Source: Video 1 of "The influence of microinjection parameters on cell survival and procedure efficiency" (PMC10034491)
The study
The authors inject adherent MEF 3T3 mouse embryonic fibroblasts with glass micropipettes, by hand or semi-automatically and with two tip sizes, and measure membrane penetration, delivery of the injected material and cell survival.

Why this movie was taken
It is an example of the penetration test. A needle can deform a cell without puncturing it, which is hard to tell under an optical microscope, so the authors inject at much higher pressure than delivery needs (120-150 hPa for the wider tip, 350-400 hPa for the finer one, in manual mode) and watch the cell. Here one cell is injected manually; the tip size is not stated. Single greyscale transmitted-light view, apparently DIC, on a widefield microscope with a 40x objective; no fluorescence is shown. Cells are living and untransfected as far as stated. The micropipette enters from the right. In this study micropipettes are loaded with rhodamine-labelled 70 kDa dextran in PBS. Frame interval and duration are not given. Scale bar 20 µm.

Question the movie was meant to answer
Does the needle get through the membrane of the targeted cell, and how, if at all, does the cell respond?

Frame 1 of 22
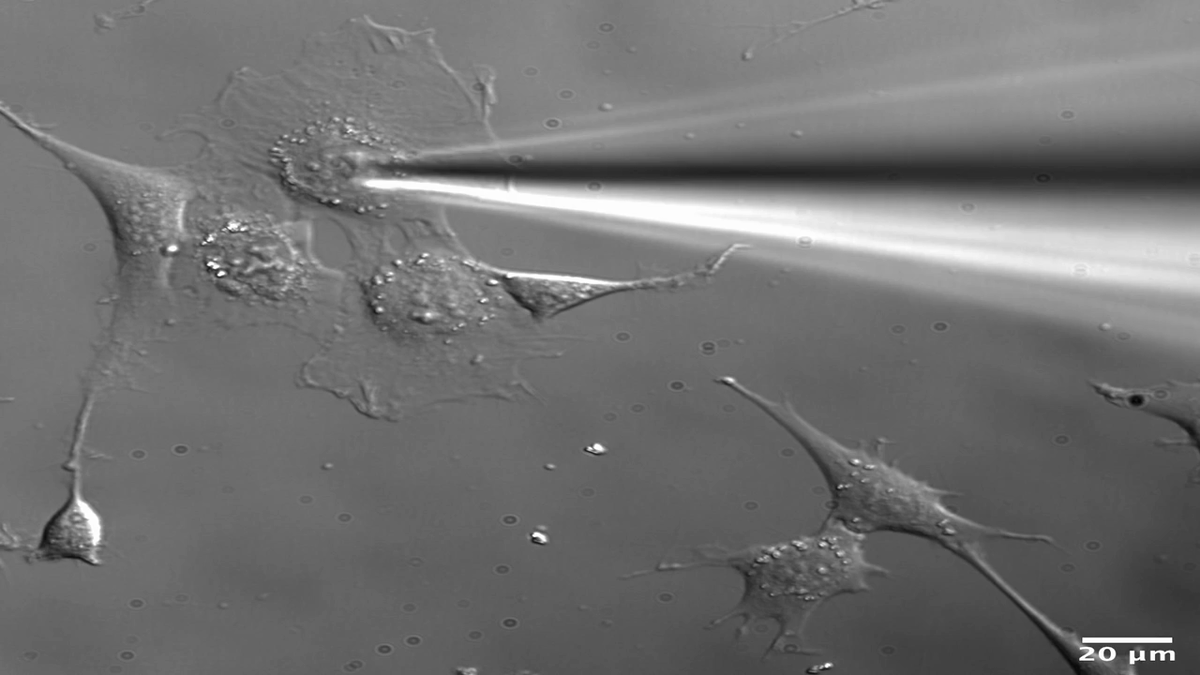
The system is a sparse group of living 3T3 fibroblasts, each holding a thin actin-supported lamella against the substrate through adhesions, with a thicker centre where the nucleus and most organelles sit. The targeted cell is well spread: its broad lamella has a ruffled margin, and a ring of refractile granules, probably lipid droplets or endolysosomes, surrounds a smoother central region, about 30 by 20 µm, in which I take the nucleus to lie. A few faint rounded bodies inside this region could be nucleoli. Its neighbours range from similarly flat cells to spindle-shaped ones with long processes.

In any such cell, the plasma membrane and the actin cortex beneath it act as one deformable barrier. A blunt or slow tip can indent this layer, even down to the nucleus, without breaking it. The high pressure tests this: if the tip is inside, fluid should enter the cytoplasm or nucleus and swell it or displace organelles faster than the cell can compensate; if not, the fluid should escape into the medium.

At the moment the shaft crosses the granule ring and the blurred pipette tip lies inside it, over the presumed nucleus. The granule ring is still orderly and the lamella flat, with no swelling or blebbing, so the cell shows no sign of injection yet. Overlap alone cannot tell whether the tip hovers above, indents or has pierced the membrane.

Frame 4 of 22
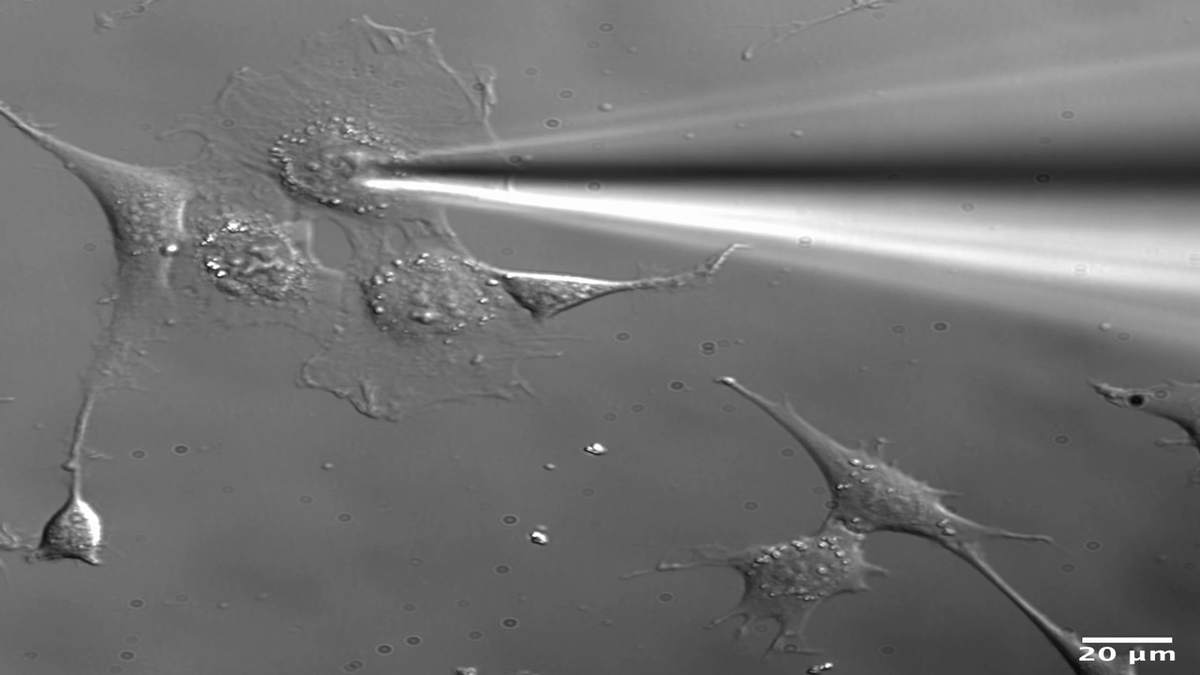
The targeted fibroblast does not visibly respond over this interval: its granule ring keeps the same arrangement beside the tip, the presumed nucleus keeps its outline, and the lamella stays flat with its ruffled edge in place. Neighbouring cells and their processes are equally still, so nothing suggests that the pipette is pulling on the cell sheet or that outflow is pushing on nearby cells.

An injection at the high test pressure should displace granules or swell the cell body, so fluid is probably not entering in any large amount yet. The simplest reading is that the tip is waiting above the cell or resting lightly on it, with the membrane and cortex still intact. A quiet puncture with little flow, or a clogged tip, would look much the same. Because the frame interval is unknown, the stillness may also cover only a moment; it serves mainly as the cell's baseline.

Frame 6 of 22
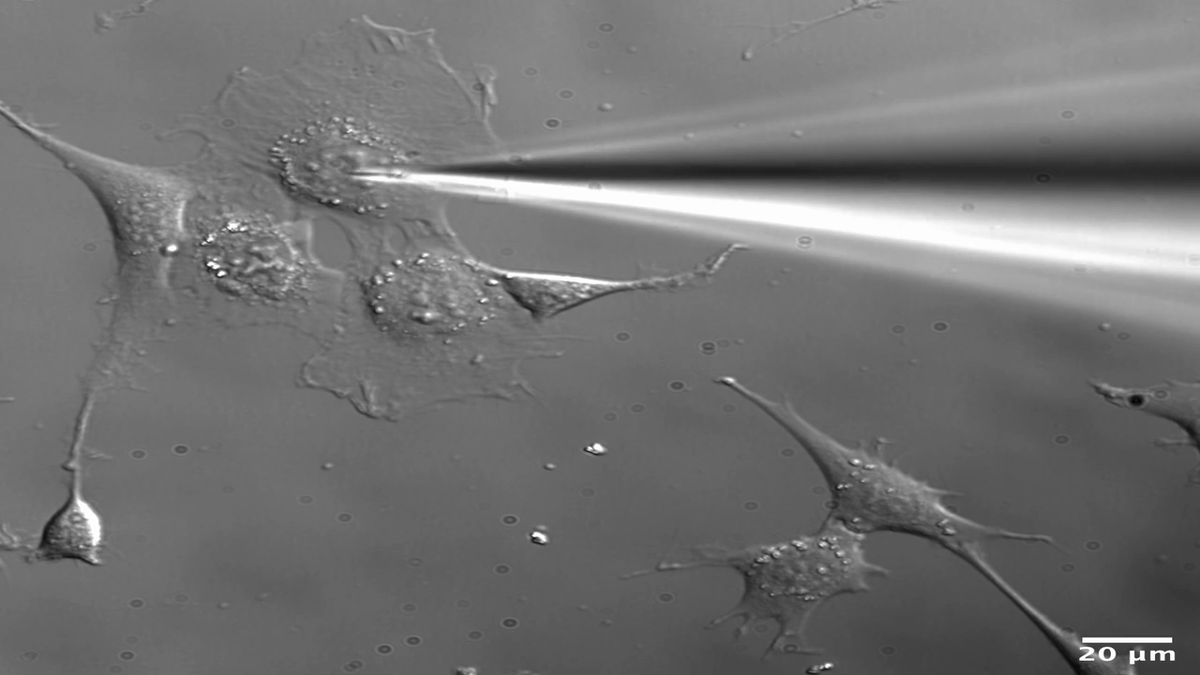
The targeted fibroblast is now probably being pressed by the pipette. The tip has sharpened into a fine point over the presumed nucleus, just inside the granule ring, so it has come down toward the plane where the cell's organelles are in focus. This descent happens late in the interval and supports the earlier reading that the tip had been waiting above the cell.

A tip at this height should load the plasma membrane and its actin cortex, and perhaps the stiffer nucleus beneath. The cell still shows no sign of taking in fluid: granules away from the shaft keep their places, the lamella stays flat and its margin does not retract. The barrier is therefore probably indented but unbroken, with the cortex and adhesions carrying the load locally. A very recent puncture, before much fluid has entered, would look the same. Neighbouring cells remain still, so any force stays confined to the target.

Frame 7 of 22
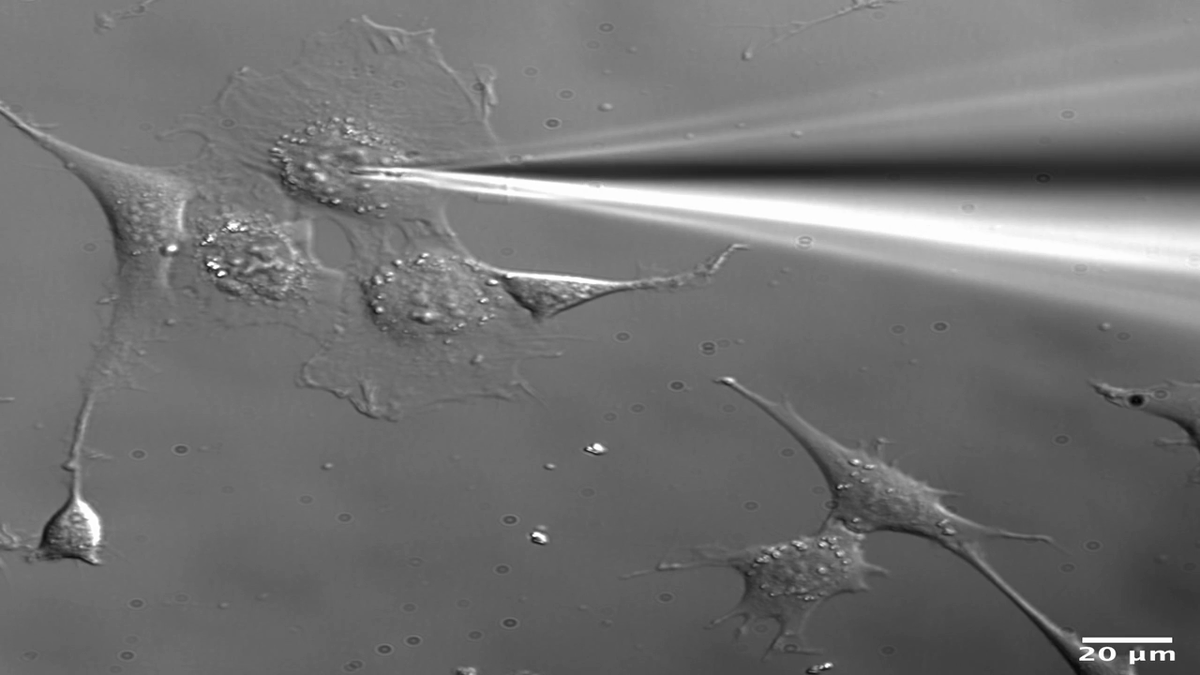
The targeted fibroblast now gives its first visible response, and it comes from the presumed nucleus. As the pipette settles slightly deeper, rounded bodies inside the granule ring abruptly become much more distinct within a single frame, and the ones nearest the tip are pushed about 0.7 to 1.5 µm away from it. The likely candidates are nucleoli, although organelles lying over the nucleus would look similar. The tip keeps its place while its walls resolve as fine, separate lines, as expected if it has reached the plane of these organelles.

The displacement shows that the needle's load now reaches the cell centre. In HeLa cells, fine needles indent the surface by roughly 0.8 to 1.8 µm before breaking through (PMC8032717), so pressing alone could move these bodies. Their sudden gain in contrast is less easily explained by pressing and fits fluid entering around them, but a change in their height or in the light bent by the glass could contribute. A puncture is therefore possible now, without being shown.

Faint streaks begin to appear just outside the granule ring, but the granules keep their places and the broad lamella stays nearly flat with its ruffled margin, so there is no general swelling. Neighbouring cells are unchanged.

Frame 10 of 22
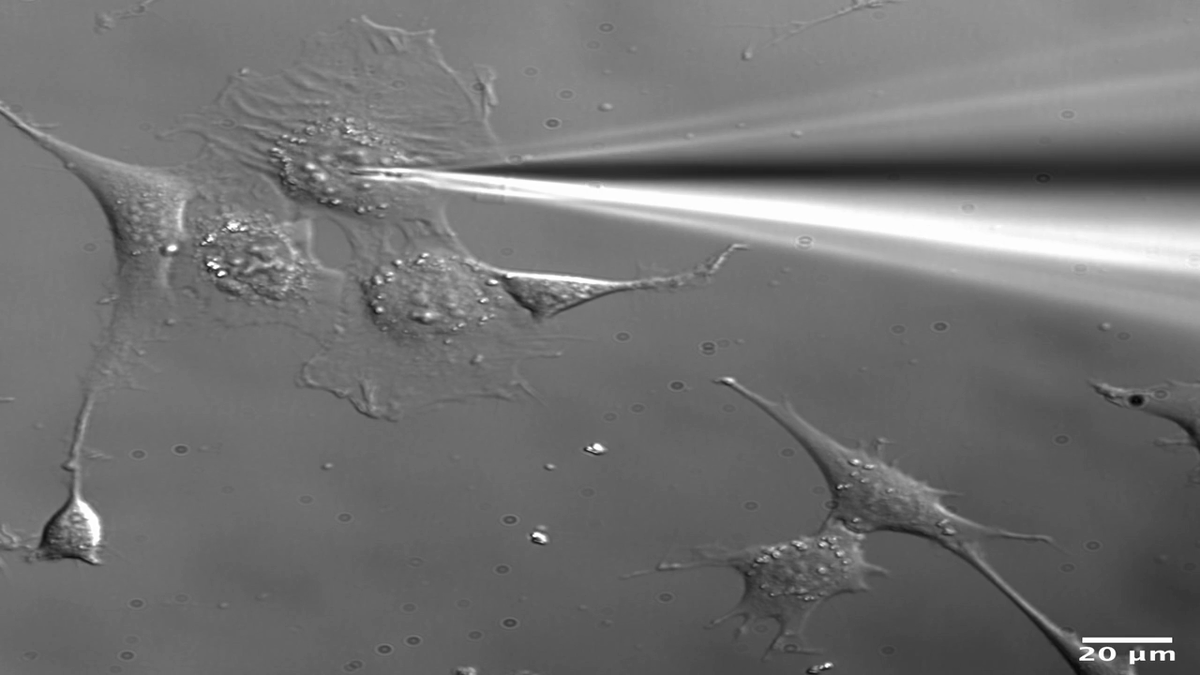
The targeted fibroblast's response now spreads from its centre into the thin lamella. Ridges and furrows appear first around the granule ring, abruptly within one frame, and then strengthen while reaching progressively farther toward the margin. They are clearest on the side away from the lower neighbours. The margin stays attached and the bodies in the presumed nucleus remain conspicuous. The pipette does not move meanwhile, so fresh pushing is an unlikely cause.

The best explanation is that the membrane has been breached and pressurised fluid is percolating outward through the cytoplasm. In other cells, fluid injected through a micropipette lifts the surface with a delay that grows with distance from the tip (PMC13008352), and the order here is similar. The fluid would raise the upper membrane where it is loosely held, while actin bundles and adhesions hold it down elsewhere, leaving furrows; many ridges run in the direction of faint streaks already present. The granule ring keeps its shape, probably because its organelles are held in the cytoskeletal mesh.

Cortical contraction triggered by calcium entry could also spread outward and wrinkle the lamella, but the margin does not retract visibly. The neighbours' lamellae stay unchanged, which argues against a focus shift. The moment of puncture itself is not visible.

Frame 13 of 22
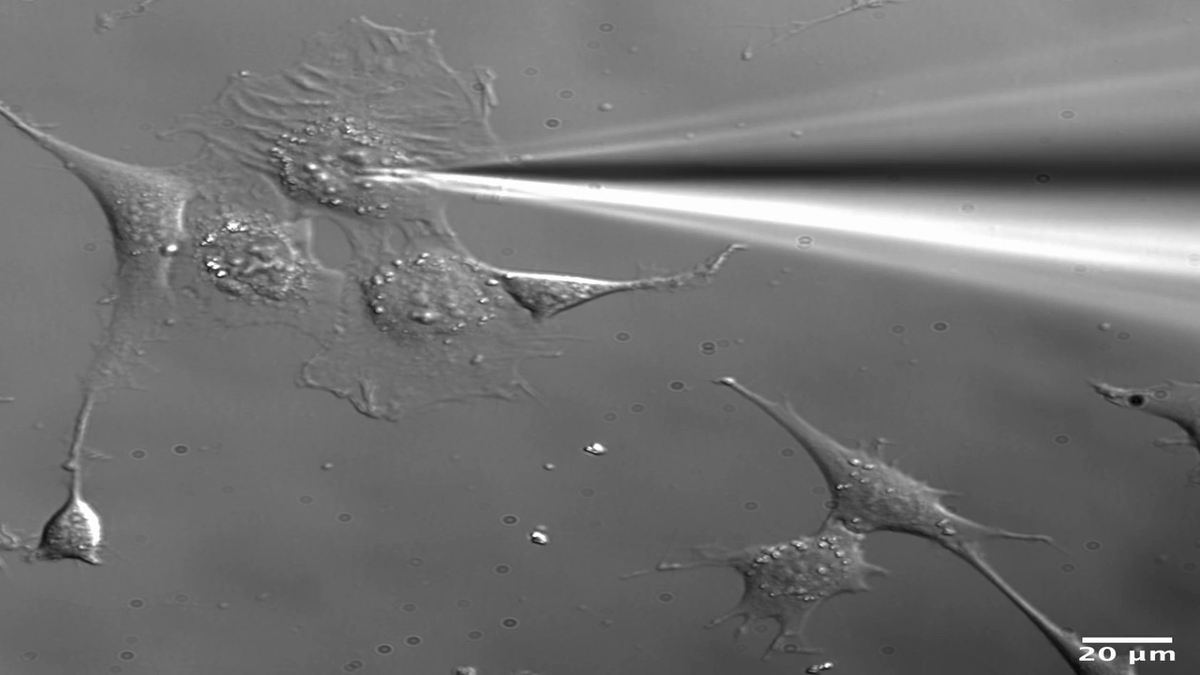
The targeted fibroblast's relief keeps growing and now reaches the outermost lamella. The ridges close to the granule ring have stopped gaining, while those farther out deepen by about half again and new ones appear near the margin. The pipette is stationary until the last frame, when it probably starts to rise slightly. A response that saturates near the centre while advancing outward, with the needle at rest, is better explained by fluid still spreading under the membrane than by further pushing. This supports the earlier inference of a breach, though no entry point or flow is visible.

The growth slows toward the end, which suggests that inflow is increasingly balanced, probably by drainage through the cytoskeletal mesh, by leakage around the glass, or by membrane unfolding from reserves. The granule ring holds its arrangement and no bleb appears, so the cortex still restrains the membrane. In another study, prolonged injection eventually lifted the membrane off the cortex as large blebs before lysis (PMC13008352); this cell has not gone that far.

One corner of the margin tightens into a compact bright node and shifts inward by a fraction of a micrometre, so some tension or contraction is probably present as well. The bodies in the presumed nucleus stay prominent and begin to move as the tip does. The neighbours do not change, so the response stays confined to the targeted cell.

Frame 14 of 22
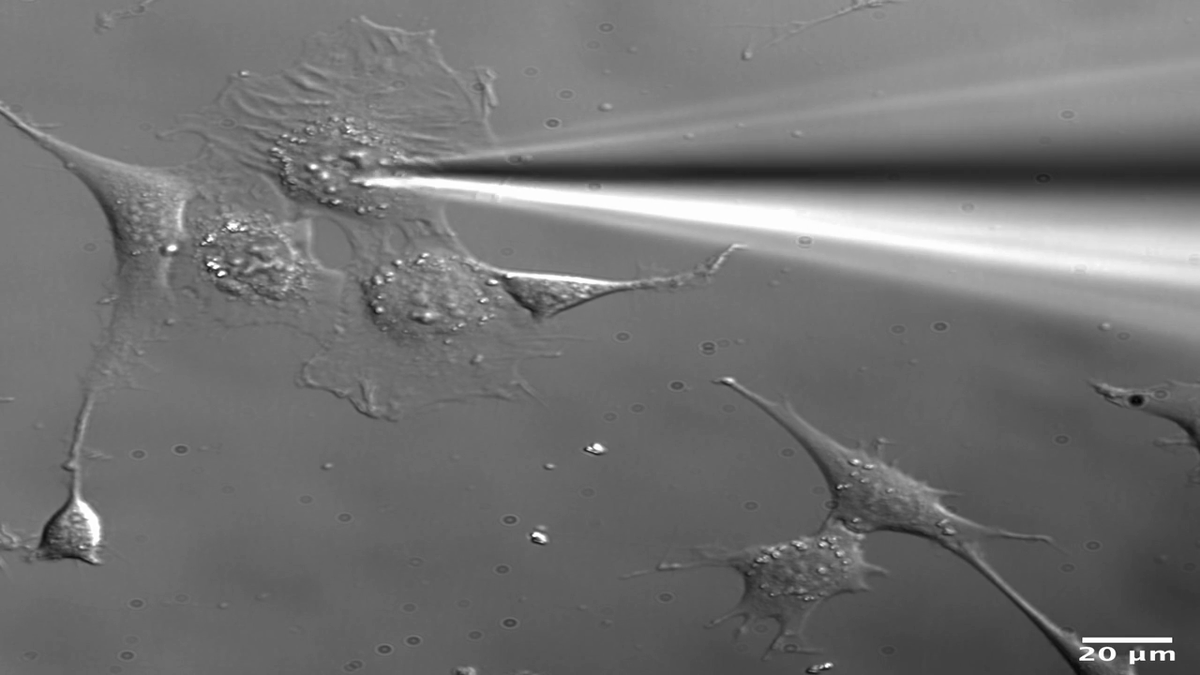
The targeted fibroblast begins to relax as the pipette lifts. The fine wall lines that marked the tip's descent have merged into a broader, softer outline, as expected if the glass is rising out of the plane of the organelles, although the tip still overlaps the presumed nucleus. Whether it has already left the membrane cannot be seen.

The lamella keeps its ridges, but they lose about a tenth of the relief they had gained, the first decrease so far, and most of it close to the granule ring. The likely reason is that inflow has stopped or fallen, so pressure starts to drain through the cytoskeletal mesh, the membrane and any remaining hole. Release of a push transmitted by the needle could contribute, because the two changes coincide. The bodies in the presumed nucleus shift back toward the positions they held before contact yet remain distinct, so that region recoils at least partly elastically while its altered contrast stays.

The granule ring stays intact, and no bleb, sudden collapse or margin retraction appears. Any hole is therefore probably small, still plugged by the glass or starting to reseal; in endothelial cells, wounds reseal within about 30 seconds with the help of calcium-triggered endosome fusion (PMC10161044). The neighbours do not change.

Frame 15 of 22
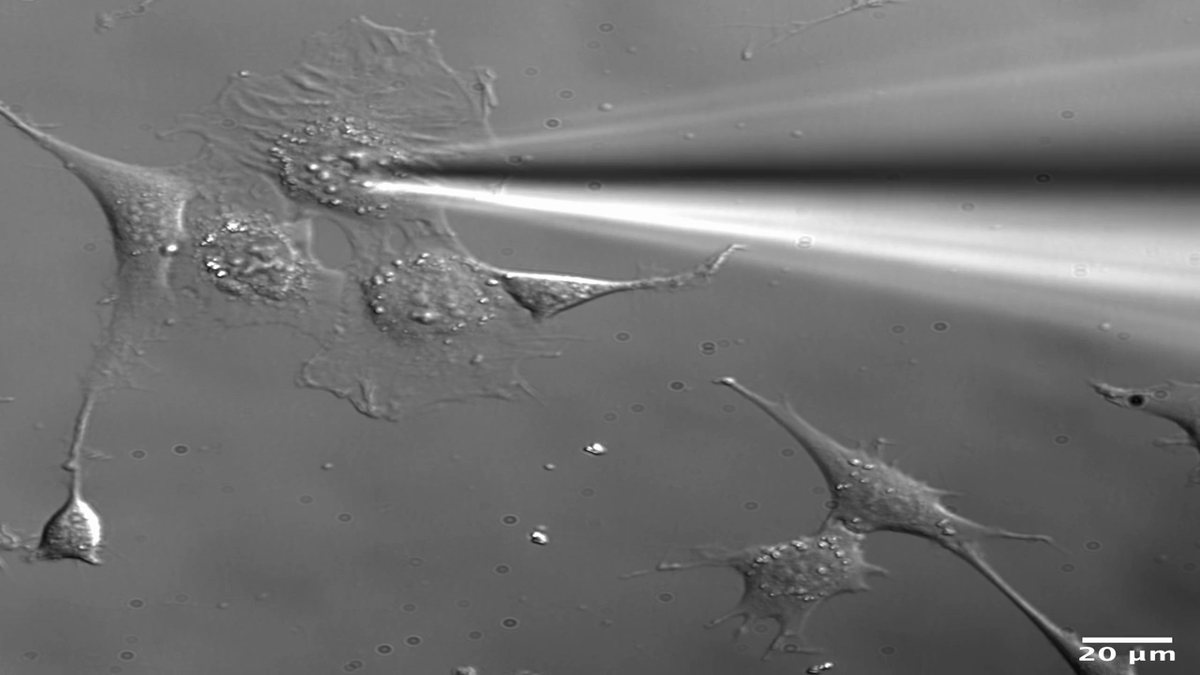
The targeted fibroblast relaxes a little further while the pipette probably continues to lift away. The glass outline softens and its shaft shifts again, extending the withdrawal suggested in the last note, although the blurred tip still overlaps the edge of the presumed nucleus, so final separation cannot be confirmed.

The ridges remain in the same places but lose about another tenth of their peak relief, so the lamella is probably draining or losing tension gradually, with no abrupt collapse through a large hole. The granule ring is not dragged along with the glass. The bodies in the presumed nucleus continue to recoil toward their original positions, as expected when a load on an elastic cell centre is removed, and they stay distinct. The membrane is therefore probably not clinging strongly to the needle.

Fluid partly held by a small or resealing wound would explain the slow loss, but so would a tip that still plugs the opening, or a contracted cortex that is letting go. The margin stays attached without blebs, which argues against rapid lysis so far but says little about later survival. The spindle-shaped neighbour beneath the shaft keeps its process in place.

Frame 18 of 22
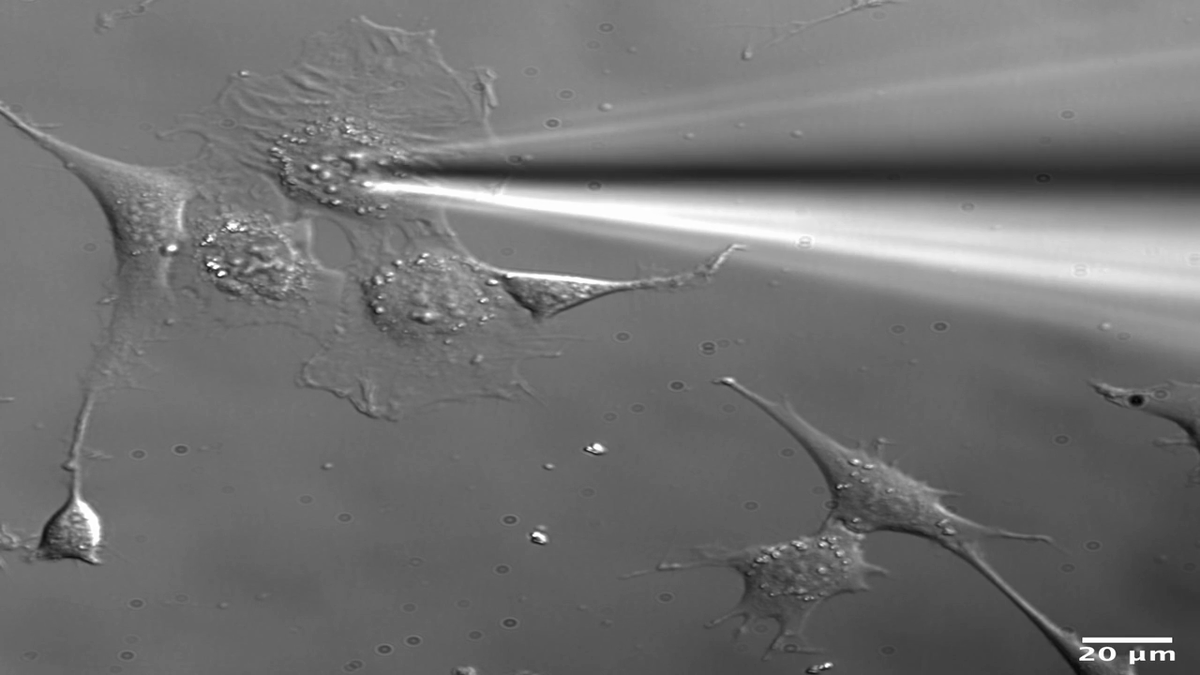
The targeted fibroblast continues to relax, more slowly than before: its lamella keeps the ridges and furrows, but they soften by roughly another tenth of their peak relief, more beside the granule ring than near the outer margin. The granules hold their arrangement, and the margin stays attached without blebs. The pipette is still, so the withdrawal inferred earlier has paused or ended with the blurred tip overlapping the edge of the presumed nucleus.

With the needle at rest, this softening is not simply the glass moving, and it shows that nothing is inflating the lamella further. If fluid did enter, inflow has probably stopped or is exceeded by drainage, and the slowing loss fits a pressure that runs down as it empties. A contracted cortex that is gradually releasing would look similar, so the relaxation does not separate the two.

The gradual course argues against a large open wound with rapid collapse, but resealing cannot be claimed, and with an unknown frame interval the period may be brief. The bodies in the presumed nucleus remain distinct, creeping slightly farther back toward their original positions. The neighbours remain unchanged.

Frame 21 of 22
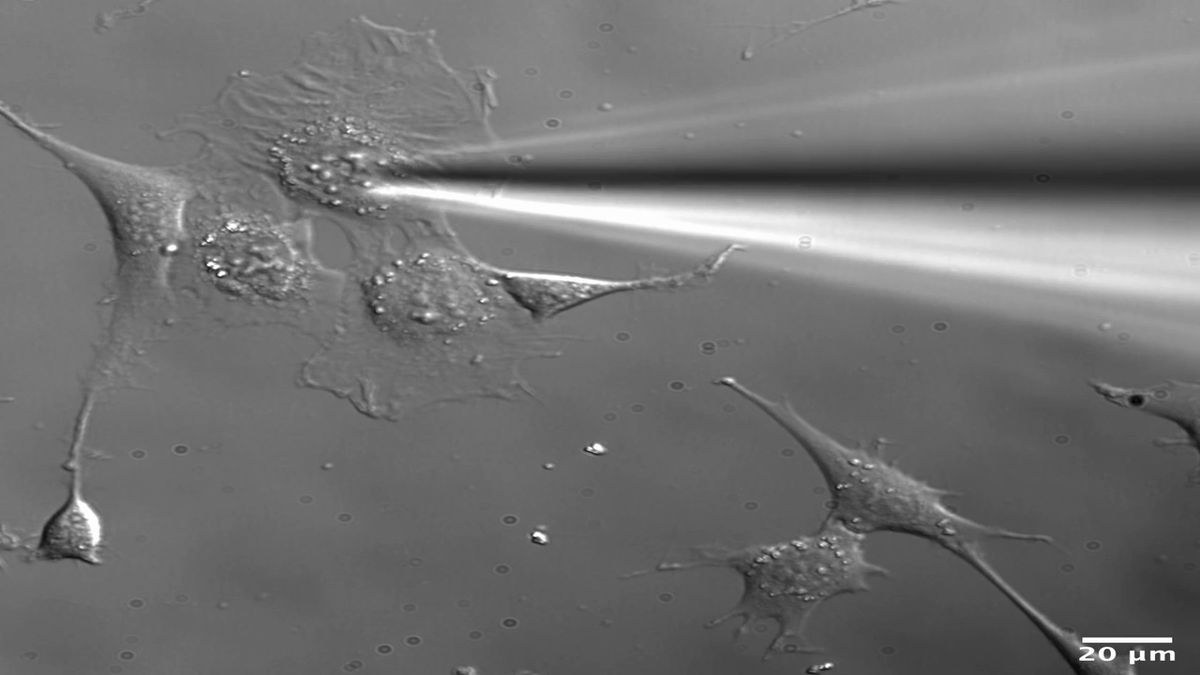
The targeted fibroblast keeps its wrinkled lamella while the pipette makes a small further move, under 1 µm and seen only at the end of the interval. The blurred tip and shaft shift slightly, so the last note's stop was a pause rather than the end of needle movement. The glass still overlaps the cell, so separation remains unproven.

The granule ring and margin do not follow the glass, so the tip is probably free of the cell or only weakly held by membrane and cytoskeleton. The ridges had been softening very slowly and are now almost steady, with no further step when the needle moves, which weakens the idea that needle contact props them up. Most of what could relax quickly has probably done so. The remaining relief could be fluid still draining, or a cortex and membrane set in a new shape.

The cell shows no blebbing, collapse or retraction, so any wound is not causing rapid, visible failure. Resealing and later survival cannot be judged without a membrane-integrity marker or longer observation. The neighbours stay unchanged.

